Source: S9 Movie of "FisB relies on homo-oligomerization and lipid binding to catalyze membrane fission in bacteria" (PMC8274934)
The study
The authors study FisB, a membrane protein of the bacterium Bacillus subtilis needed for a membrane fission step during spore formation, and test what governs where it goes in the cell and how it moves.

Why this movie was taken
It is the drug-treated half of a comparison with and without a block of cell wall synthesis; a cell wall machinery protein, GFP-Mbl, was filmed in the same way in other movies. Here the cells (strain BMB014) make FisB fused to monomeric GFP, induced with IPTG in growth medium. Fosfomycin (50 µg/ml), which inhibits cell wall synthesis, was added 45 min before imaging and is also in the 2% agarose pad. Single grey-scale panel showing a field of many cells; brighter means more GFP-FisB signal. TIRF microscopy, so only fluorescence near the coverslip is seen; 488 nm excitation, 100 ms exposure, 1 frame per second; the file has 20 frames. Whether this file was corrected for photobleaching is not stated. Scale bar 5 µm.

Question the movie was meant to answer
How is GFP-FisB distributed, and how, if at all, does its signal move over time when cell wall synthesis is inhibited?

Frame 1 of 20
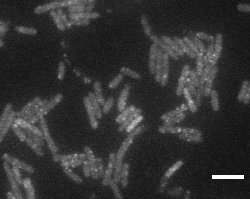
FisB is a membrane protein anchored by a single transmembrane segment. In sporulating *B. subtilis* the mother cell normally makes it during engulfment, and it gathers where the engulfing membrane must be cut to release the forespore. Here IPTG drives GFP-FisB in growth medium instead, so its behaviour can be watched in the plasma membrane without an engulfment neck.

The rod shape depends on peptidoglycan synthesis. In other work, Mbl, an actin homologue, travels around the cell's circumference with the synthesis machinery and needs active synthesis to move. Fosfomycin blocks MurA, the first committed step in making wall precursors. If FisB rode on that machinery, its directed motion should stop; if it simply diffuses in the membrane, it should keep moving.

After 45 min of drug, most cells are still recognisable rods, singly, in chains or packed side by side, so widespread lysis has not occurred. GFP-FisB is spread along the membrane facing the coverslip, with small brighter spots on many cells, probably clusters of several molecules, and no single dominant focus per cell. Total signal differs between neighbours, perhaps through uneven expression or contact with the glass. Faint specks between some cells may be remnants of lysed ones. One frame cannot show whether the spots move.

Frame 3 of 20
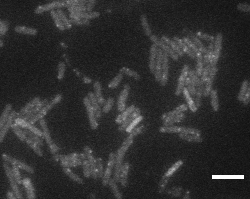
GFP-FisB is rearranging in parts of the membrane within a second or two, although cell wall synthesis should be blocked, but its brighter units mostly stay. The cells hold their places and outlines. Near the middle of the big cluster, near the lower end of its left-hand rods and in the horizontal chain below, bright spots remain within about 0.1–0.2 µm of where they began. Of the brightest third of spots in ordinary cells, about nine in ten are still near their starting sites after 2 s. Among the dimmest third only a little over half are, while new faint spots appear. I see no spot stepping steadily across a cell's width.

Mbl's relative MreB moves at about 37 nm/s (PMC7468405), so over this interval Mbl would shift by less than the blur of one spot, and staying put does not yet argue against it. The changes among dim spots fit small, mobile FisB units diffusing through the membrane, some probably leaving the thin illuminated zone as the cell surface curves away. Noise and blinking could also make dim spots vanish, and the signal in the cells has already fallen by about 15%, most simply by bleaching. The bright, lasting spots are more likely small clusters than chance overlaps of molecules.

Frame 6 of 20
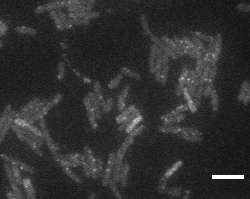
Some FisB units stay put while others change, which points to a mix of slow clusters and faster molecules in the same membranes. Near the upper end of the bright rod at the lower edge of the big cluster, one spot holds its place, to within a few tenths of a micrometre, for all 3 s. A neighbour brightens beside it, and by now a third is visible. Spots near the lower end of the cluster's left-hand rods and in the horizontal chain below also persist. Elsewhere, mostly among the dimmer ones, spots still come and go between frames.

Repeated appearance at one site makes noise or chance overlap unlikely for these lasting spots, so they are probably small oligomers diffusing slowly or briefly trapped. Single FisB molecules, probably faster, would blur into the diffuse signal. That diffuse signal has lost about a quarter of its strength since the start, so bleaching will end some tracks. No spot makes a clear run across a cell, but Mbl-like speeds would give only about 0.1 µm here, so slow directed motion is not yet excluded.

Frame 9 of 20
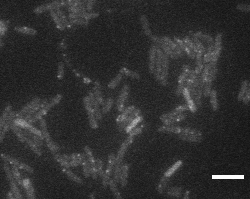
FisB keeps both behaviours over these 3 s of drug exposure: some units barely move, while others shift or vanish. In the horizontal chain below the big cluster, one spot stays at the same site to within about 0.1 µm, and another persists in the small group just above it. Next to the upper end of the bright rod, two of the three neighbouring spots hold their places. The brightest gives way to a dimmer spot roughly 0.7 µm away. For one frame both sites are lit together, so one unit dimming while another remains is more likely than a single jump.

The spot near the lower end of the left-hand rods almost vanishes after 1 s, then shows again dimly within a few tenths of a micrometre of its old site. It need not have bleached: the unit may be flickering, loosening, or moving in and out of the illuminated zone. No spot advances consistently across a cell, but the stationary ones are still compatible with very slow movement. The cells keep their outlines.

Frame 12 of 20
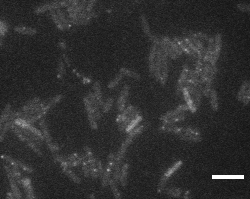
FisB continues to show both slow and fast behaviour, with no sign of steady transport. In the horizontal chain below the big cluster, one spot stays at its site, within about 0.1 µm, for another 3 s, as does the upper of the spots beside the bright rod. The nearby spot there stretches for 1–2 s, then becomes compact close to where it began, which suits local wandering or two overlapping units better than directed travel. In the small group above the chain, a persistent spot dims and shifts about 0.2 µm. That is a small step that fits slow diffusion, though motion at Mbl-like speed would look similar.

Near the chain's far end, a bright spot appears within 1 s beside a fainter one that was already there. The new spot stays while its neighbour, about 0.6–0.7 µm away, brightens and then dims. At the lower end of the left-hand rods the flickering spot is clear, then weak, then clear again, so a weak second does not mean that FisB has left the site: a unit may re-enter the illuminated zone or cluster again.

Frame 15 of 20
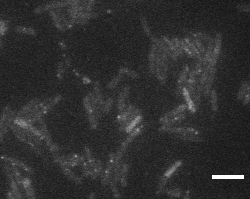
FisB still moves like a set of wandering units of different mobility, not cargo on a moving machine. The spot in the small group above the horizontal chain has kept creeping: it is now about 0.4 µm from where it sat at 8 s, partly across its cell. That stretch alone could pass for slow directed motion. In the chain, the long-tracked spot dims over these 3 s and is nearly lost, yet it has stayed within about 0.1 µm of one site since the start. At Mbl-like speed it should have gone about 0.5 µm, so this unit was held, not carried. At the chain's far end one spot almost disappears for a second and then returns, while its neighbour 0.7 µm away, already present, brightens. Two units flickering side by side explain this better than a jump.

Two neighbouring spots in the cells below the central group are informative. The upper shifts about 0.4 µm within 2 s, mostly along the cell's length, and then stops. The lower shifts about as far the opposite way, mostly within the last second, and dims. If these are the same units throughout, they move several times faster than Mbl does in other work, and not around the circumference, which suits diffusion with pauses. The cells keep their shape.

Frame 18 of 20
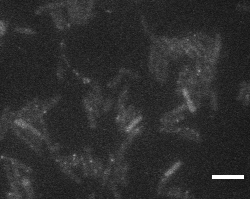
FisB units keep wandering under fosfomycin, and one reverses. The long-tracked unit in the small group above the horizontal chain, which had been creeping one way, now moves back about 0.4 µm, most of it within 2 s, and dims. It ends within about 0.15 µm of the site it held at 8 s. Returning faster than it left, it looks like a unit diffusing in the membrane, although one faint track cannot exclude brief directed runs.

In the lower part of the big cluster, one unit brightens, stays near its site, and gains a neighbour about 0.6 µm away by the end. Below the central group, the upper of the paired spots weakens at its pausing site, with signal about 0.3 µm away for 1–2 s, then returns close to that site, so a dim frame need not mean that FisB has left. The spot at the chain's far end shifts about 0.4 µm as it fades. The diffuse signal falls by a further tenth or so, leaving it at less than half its starting level, so bleaching contributes to these losses. The bright rods keep their positions, making stage drift an unlikely cause.

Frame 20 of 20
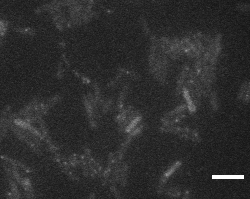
FisB ends the movie as it began, as a mix of slow units and short-lived ones in the membrane, with no steady transport under fosfomycin. In the lower part of the big cluster, one unit stays within about 0.1 µm while dimming. In the cells at the lower left, several others hold to about 0.2 µm, whereas a bright spot in the group above them is gone within 1 s. In the small group above the horizontal chain, the long-tracked spot dims and brightens again close to the site it had returned to, as if paused.

The diffuse signal has lost about 60% since the start, so bleaching must end many tracks and only a few units can be followed throughout. Mbl-like motion would carry a unit roughly 0.5 µm or more across the cell in 19 s. The clearest long-lived ones do not do this: the chain's unit stayed at one site until it faded, and the small group's unit went out and came back. Followed together, the longer-lasting spots spread out roughly in proportion to time, as diffusion predicts, with a coefficient near 0.003 µm² per second. Diffusion with pauses fits best, suggesting that FisB needs no active wall synthesis to move. The drug's effect is not measured here; the untreated cells and the Mbl movies must provide that test.

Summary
FisB is a single-pass membrane protein, made here outside sporulation, so no engulfment neck is present to capture it. Fosfomycin blocks MurA and so starves the wall machinery of precursors. If FisB rode on that machinery, it should stop. At 0 s FisB lies across the membrane near the glass, as a diffuse pool with many small spots. From 2 to 5 s most brighter spots hold to a few tenths of a micrometre, while dim ones come and go. One unit in the horizontal chain stays within about 0.1 µm until it fades near 14 s. Around 11–14 s two neighbours below the central group shift about 0.4 µm in opposite directions. Another unit creeps about 0.4 µm from 8 to 14 s and is back near its earlier site by 17 s. Few spots last until 19 s. The signal in cells falls by about 60%, to a similar extent as in the untreated FisB movie, so bleaching probably explains many losses. Cell positions hold, but fading blurs individual outlines, so late frames say little about shape.

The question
Largely answered, with the companion movies. Under fosfomycin, GFP-FisB is spread over the membrane with many small spots and no dominant focus per cell (frame 1). Spots wander, pause, reverse, appear and vanish, with no steady run across a cell (frames 3–20). The mean squared displacement of the longer-lasting spots rises almost in proportion to time, from 0.025 µm² at 1 s to 0.12 µm² at 8 s, as in diffusion. In the untreated FisB movie the rise is nearly the same (0.025 to 0.11 µm²). Measured the same way, Mbl's rises without drug (0.007 to 0.022 µm²) and stays flat at about 0.006 µm² with it, so the block stopped the wall machinery in those cells. FisB therefore keeps moving when Mbl stops, and diffusion with brief trapping fits best. Limits remain: at 1 frame per second spots are hard to link, bleaching shortens tracks, each condition is one field here, and brief directed runs of a few units cannot be excluded.

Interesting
1. A few rods, such as the one at the lower edge of the big cluster, one in the central group and one lying alone below the chain, are bright and nearly uniform. They lose about a third to a half of their signal while neighbours lose about 60%. They could be dying, autofluorescent cells, or cells holding cleaved, soluble GFP or more FisB. The difference is clear, the cause uncertain. Test with a dead-cell dye, a strain without GFP, and anti-GFP blots.

2. Faint specks form a broken line between the upper group and the central cells. The steadiest ones keep their places to about 0.1 µm, and the line keeps roughly 60–90% of its brightness to 19 s. They may be remnants of lysed cells with immobile FisB or autofluorescence. Their persistence is clear, but not what they are. Test with a membrane dye and GFP-free cells.

3. Slow and short-lived FisB units share the same membranes, with and without the drug. Slow ones may be oligomers, or molecules held by lipid or wall contacts. The mixture is fairly convincing, its cause a guess. Test with faster single-molecule tracking, bleaching-step counts and oligomerisation or lipid-binding mutants.

